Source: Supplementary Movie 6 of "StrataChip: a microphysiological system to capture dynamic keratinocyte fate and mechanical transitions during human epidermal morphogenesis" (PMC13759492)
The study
The authors build a small microfluidic device in which human epidermal keratinocytes (Ker-CT, an immortalized line) grow on a collagen gel containing human dermal fibroblasts. Removing the medium above the cells creates an air-liquid interface, used to promote formation of a layered epidermis. They examine the tissue by staining, single-cell RNA sequencing and live imaging.

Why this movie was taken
It belongs to the live 3D imaging of keratinocyte behaviour at an early stage of layering, in unperturbed tissue (the legend says "after 2 days in culture (post-ALI)"; whether the days count from seeding or from the air-liquid interface is unclear). Spy555-FastAct (white) is a live probe for F-actin and shows cell outlines; nuclei are not labelled. Single panel: an orthogonal (side-view) image from a spinning disk confocal stack, z-step 1 µm. The gel side is presumably at the bottom. One frame every 5 min, printed clock 0 to 60 min. Scale bar 20 µm.

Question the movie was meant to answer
What do individual keratinocytes do, in shape and position, within the young epidermis over one hour?

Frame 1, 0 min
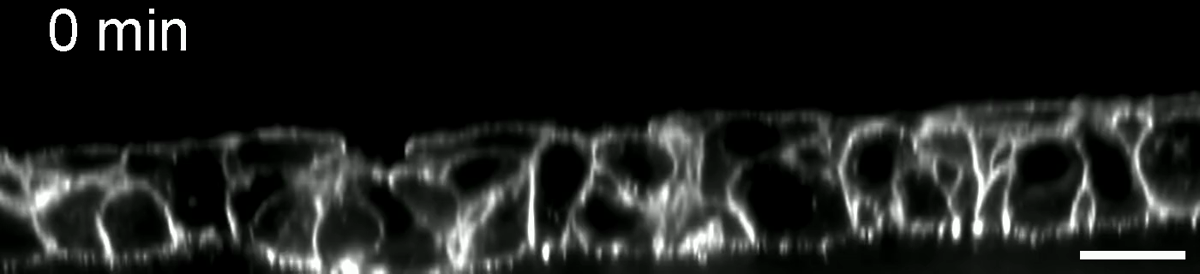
This is a young human epidermis in which keratinocytes are just beginning to sort into layers. Basal keratinocytes sit on the collagen gel, divide there and hold on through integrins; in epidermis generally, cells committed to differentiate loosen that hold, move up and flatten, while cadherin junctions tied to cortical actin keep the sheet together. The F-actin probe shows those cortices, so one hour of side views can test whether single cells change shape, shift between layers or stay put; fate cannot be read without lineage markers, and division only from cell shape.

At the start the tissue is only about 22 to 25 µm thick, one to two cells deep in most places. Rounded or columnar cells stand on the gel, some apparently spanning most of the height, beneath thin, flattened cells that form a partial roof. Actin is strong along upright cell-cell borders and in spots along the base, probably adhesions or small protrusions into the matrix. The roof is interrupted by a gap roughly 11 µm wide, where flat cells end in blunt, actin-rich edges and deeper cells, one narrowing toward the top, reach the free surface. The gap could be a site where a cell is rising, where one was shed, or where the roof has not yet closed; a single section cannot say which.

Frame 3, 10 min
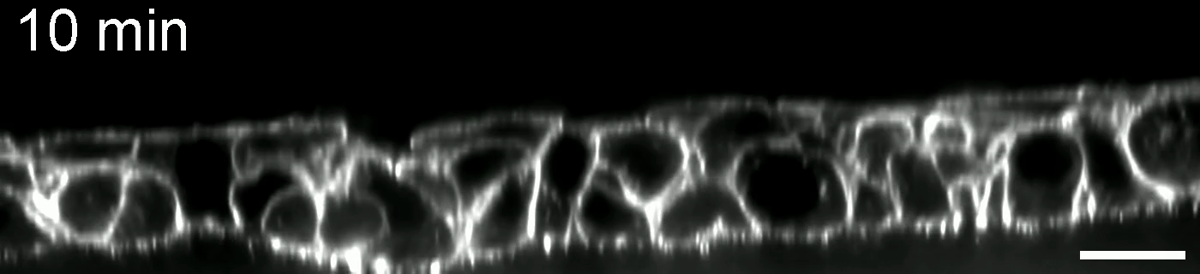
The keratinocytes are reshaping and exchanging contacts within minutes, while the layered sheet as a whole holds its thickness. Near the middle, a tangle of actin gives way to a clear three-way junction beside a dome-shaped cell with a broad base on the gel. Its larger neighbour rounds up within a continuous actin cortex, as expected if cortical tension rises. That could precede mitosis, but without nuclei it may simply be crowding.

Farther along the sheet, a small profile on the gel widens beneath a cell whose lower part draws up. Beside it, the upper stretch of a tall border disappears by 10 min, and a compact, actin-rimmed profile appears just under the roof. Cells are probably sliding past one another and competing for basal space, although cells moving through this thin section could look similar, so upward delamination is not established.

At the sheet's far, thicker end, a large rounded cell that rested almost on the gel lifts its actin-rich underside by about 2 µm, and the edge of its neighbour begins to fill the space below; it may be loosening its basal hold.

The roof gap stays about as wide, with blunt margins, so those flat cells are not closing it on this timescale.

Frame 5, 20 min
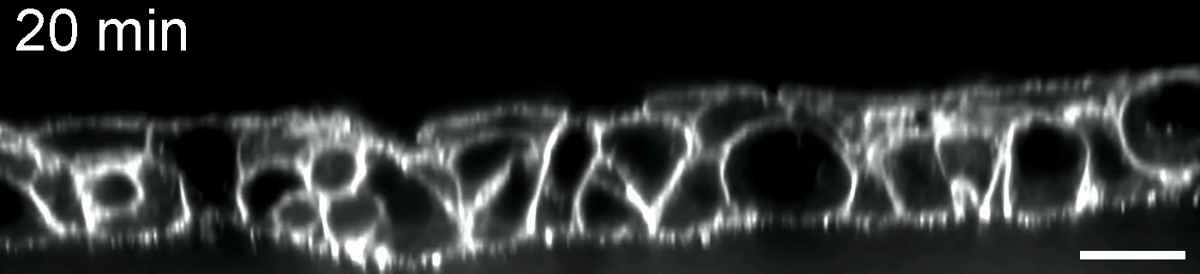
The clearest loss of a foothold so far is in a basal keratinocyte near one end of the sheet, which gives up its visible contact with the gel within ten minutes. At 10 min it reaches nearly to the base; by 15 min dense actin gathers beneath and beside it, and by 20 min it is a smaller, thick-rimmed ring held above the base. One neighbour now occupies space below it, and the cell on its other side has widened down to the gel. This fits delamination, with cortical contraction and neighbours closing in underneath, but a cell sliding out of the section could also shrink this way.

Beside the roof gap, a round profile appears above two basal cells and enlarges, so a cell is rising, squeezing in or entering the plane.

The large central cell keeps rounding up. It widens from about 23 to 25 µm and grows taller, its sides bulging and its top doming against the roof, while a neighbour's footprint narrows beside it. A cell merely spreading for basal space would not be expected to gain height, so swelling and rounding before mitosis becomes the better guess, although DNA is unlabelled. The compact profile under the roof collapses to a bright actin spot, so it was not a stable new suprabasal cell in this section.

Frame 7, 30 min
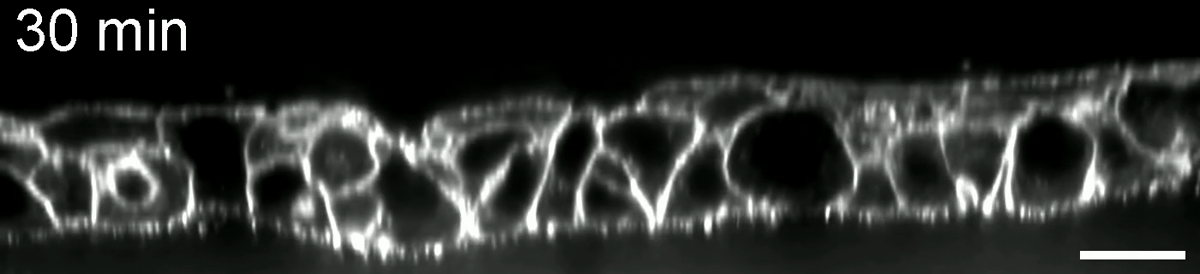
Beside the roof gap, a suprabasal keratinocyte is growing in section at its neighbours' expense. The round profile above two basal cells widens steadily from about 10 to 13 µm between its borders. Judged against the gel, because the whole field drifts upward, its top rises about 2 µm and its lower side sinks about 1 µm, so the roof domes over it. Below, the small profile on the gel shrinks to a ring by 25 min, then to a solid actin spot. Its cortex may be contracting as it gives up basal space, perhaps with its volume shifting upward, but these could also be cells crossing the plane, and I cannot show that the two profiles belong to one cell.

The large central cell stays about 25 µm wide while its lower corners curl up and its foothold narrows from about 19 to 15 µm, leaving actin spots on the gel beneath. That is how a cell rounding for mitosis loosens its grip.

The thick-rimmed ring near the sheet's end weakens my delamination reading. It tightens but gains no height, moving sideways off a border until a neighbour's outline seems to surround it. A cell extension cut across, or partial engulfment, would look like this too.

At the thicker end, the rounded cell's actin-dense underside has lifted about 4 µm since the start, with a neighbour spreading beneath. That fits delamination better, though the cell is cut by the edge of view. Most other upright junctions hold steady.

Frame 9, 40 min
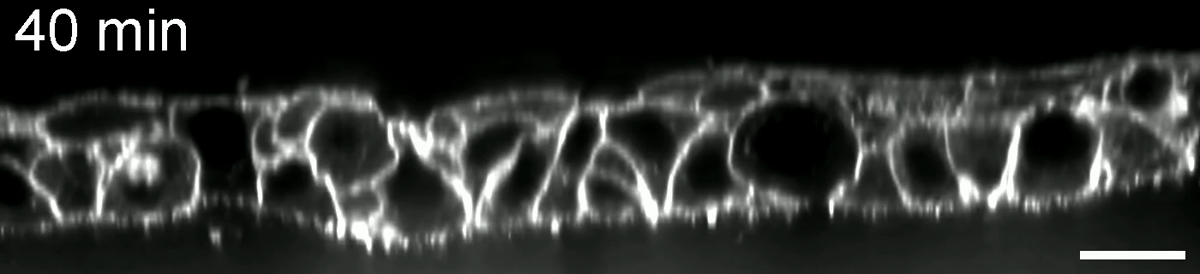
The suprabasal keratinocyte beside the roof gap keeps enlarging in section, from about 13 to 16 µm wide. Relative to the gel, its top rises about 2 µm and its lower boundary sinks by a similar amount, and the actin-rich roof over it thins, as if being stretched. That lower boundary looks incomplete on one side, so the round profile may be joined by a neck to the small compartment beneath, where basal actin is becoming dense. My "round cell above two basal cells" could therefore be one bottle-shaped cell still holding the gel, though a weakly labelled or oblique border would look the same. The neighbouring actin spot on the gel is gone by 35 min, leaving that basal space to the adjacent cell.

The large central cell remains round, about 25 µm wide on a reduced foothold, as a cell paused in mitosis would.

The thick-rimmed ring collapses into actin clumps inside its neighbour's outline, again without rising. This fits a retracting protrusion, a dying or engulfed cell, or exit from the section better than upward delamination.

At the sheet's far, thicker end, the cell that had been lifting off the gel shrinks to a compact ring under the roof as its underside rises further and the cell beneath expands. It could be contracting upward or leaving the plane.

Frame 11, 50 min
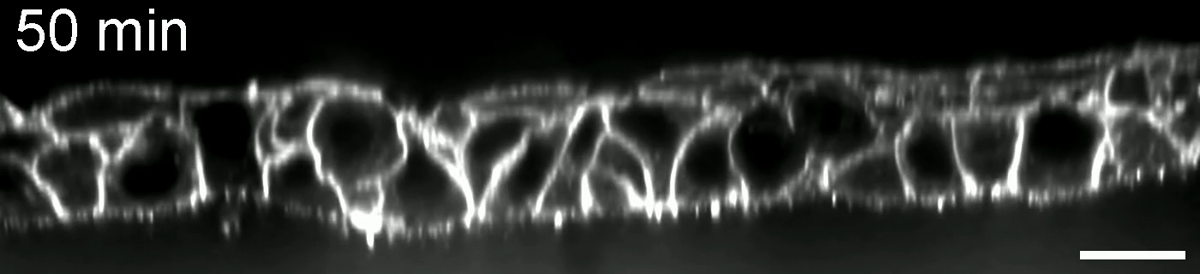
The large central keratinocyte appears to divide, splitting in two within about ten minutes. At 40 min it is round and about 25 µm wide; by 45 min its cortex folds in from the top and an actin-rich border indents the underside, and by 50 min two similar profiles, each about 15 µm across, lie side by side. This is what an actomyosin cytokinetic ring would do, and it explains the earlier rounding, though DNA is unlabelled.

The division is tilted, but shallowly, about 20° from the gel in this section: one daughter stays low on the gel, the other lies higher under the roof, while the adjacent basal cell extends beneath it. In mouse epidermis the axis can still change after the furrow forms, tilting either way depending on whether the upper daughter keeps a basal foot (PMC6959978), so its fate is open.

The actin clumps near the sheet's end re-form a ring, then vanish by 50 min as a dark, actin-free core, probably the surrounding cell's nucleus, opens in their place. The earlier collapse was not final; clearance or exit from the section fits. The cell beside the gap widens more slowly, to about 17.5 µm, its narrow foot still over dense basal actin, supporting a bottle shape.

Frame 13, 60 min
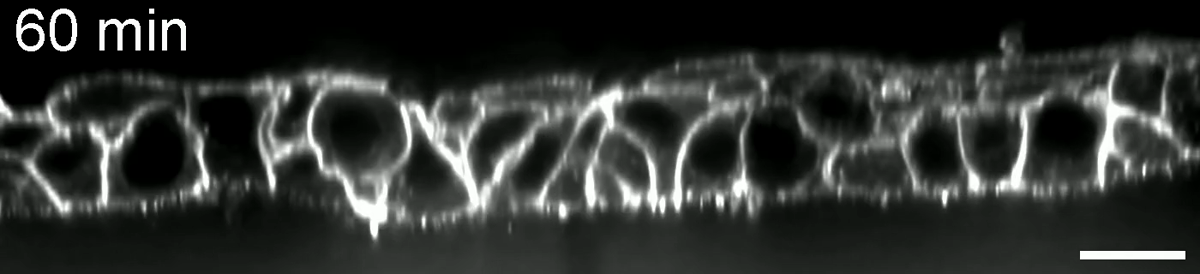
The two presumptive daughters are now settling at different levels. The lower one, which never left the gel, loses its round shape by 55 min and spreads its base by 60 min. Its sister stays under the roof, about 15 µm wide; at 55 min it tapers to a point above an actin-rich strand, and by 60 min its underside is smooth, with no visible contact with the gel. The lower daughter and the neighbouring basal cell occupy the space beneath it, and the axis between the sisters has steepened to between 25° and 30°. In mouse epidermis, upper daughters that lose their basal foot tilt further upward, while those that keep it return toward the basal layer (PMC6959978). This tilted division has therefore placed one cell suprabasally for at least 10 min, without an established basal cell having to delaminate. Whether that daughter differentiates or reinserts is beyond this movie.

At the thicker end, a suprabasal keratinocyte widens from about 8 to 10 µm as a thin wedge, probably the last of the cell that had been lifting off the gel, disappears and a single straight border replaces it. Near the opposite end, the basal cell that had surrounded the ring domes beneath the roof around an enlarging dark core, either rounding up or now cut nearer its middle.

The bottle-shaped cell reaches about 19 µm wide over its narrow foot, and the roof gap stays open.

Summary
In a young epidermis, basal keratinocytes compete for footholds on the gel, and cells can reach the upper layer by delaminating or by tilted division; cortical actin drives the shape changes and junctions keep the sheet continuous. Here the sheet stayed one to a few cells deep, and most upright borders persisted while small groups of cells remodelled.

From 0 to 20 min, keratinocytes exchanged contacts and the large central cell rounded up, growing taller and wider. From 20 to 40 min it stayed about 25 µm wide while its foothold narrowed, then appeared to divide at a shallow tilt between 40 and 50 min. By 60 min the lower presumptive daughter had spread on the gel, while its sister remained under the roof of flattened cells. Beside the roof gap, a round profile enlarged from 20 min to the end, more slowly after 40 min, apparently joined to a narrow, actin-rich foot. At the thicker end, a large rounded cell lifted about 4 µm off the gel by 30 min, then shrank beneath the roof. Near the other end, a thick-rimmed profile lost its visible foothold by 20 min, but did not rise, and was gone by 50 min. The roof gap stayed open.

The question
The movie answers this partly. Within an hour, individual keratinocytes round up, widen or narrow their bases, exchange neighbours and probably divide, while many hold their place. The clearest change of layer is the tilted division: one round cell at 20 to 40 min, a furrow at 45 min, two unequal-height profiles at 50 min, and one basal and one suprabasal profile at 60 min. The authors label this movie an asymmetric division, and their 3D reconstruction (Movie 7) shows one cell becoming two, with the upper daughter off the gel at 60 min, so a neighbour crossing the plane is unlikely. "Asymmetric" rests here on position; fate is unmarked. The bottle-shaped cell (30 to 60 min) shows growth of an upper cell body above a retained foot, but not completed delamination. For it and the other cells, one thin section without nuclear, membrane or fate labels cannot exclude movement across the plane.

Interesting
First, tilted division may seed the upper layer before the roof is complete. The axis was only about 20° from the gel at 50 min, within the range counted as planar in mouse epidermis, and steepened to between 25° and 30° by 60 min, with no basal foot visible on the upper daughter. In mouse, loss of that foot goes with turning toward perpendicular (PMC6959978), yet about half of such off-membrane daughters reinserted in skin explants (PMC8163813). I am confident of division, less so of lasting placement. Labelled histones, full 3D tracking and later keratin 10 staining would test whether the upper daughter differentiates or reinserts.

Second, the bottle-shaped cell keeps a narrow foot over unusually dense basal actin, from 45 to 60 min. The delaminating keratinocyte in the study's Movie 3 passes through the same shape, with dense actin under a narrowing foot before a neighbour fills in beneath it, so a delamination intermediate is the better guess over a cell rounding for mitosis on a stalk. My confidence is moderate for both shape and cause. Integrin and DNA reporters, longer imaging and local laser cutting of the foot would separate these.

Third, the thick-rimmed ring seems enclosed within its neighbour's outline at 30 min and is gone by 50 min, when a probable nucleus occupies its place. It could be engulfment of a dying cell, a cell-in-cell event, or an invaginating protrusion that leaves the section; the nucleus coming into view favours the last. My confidence is low. Mosaic membrane labels with caspase and lysosome reporters, followed in 3D, would decide.

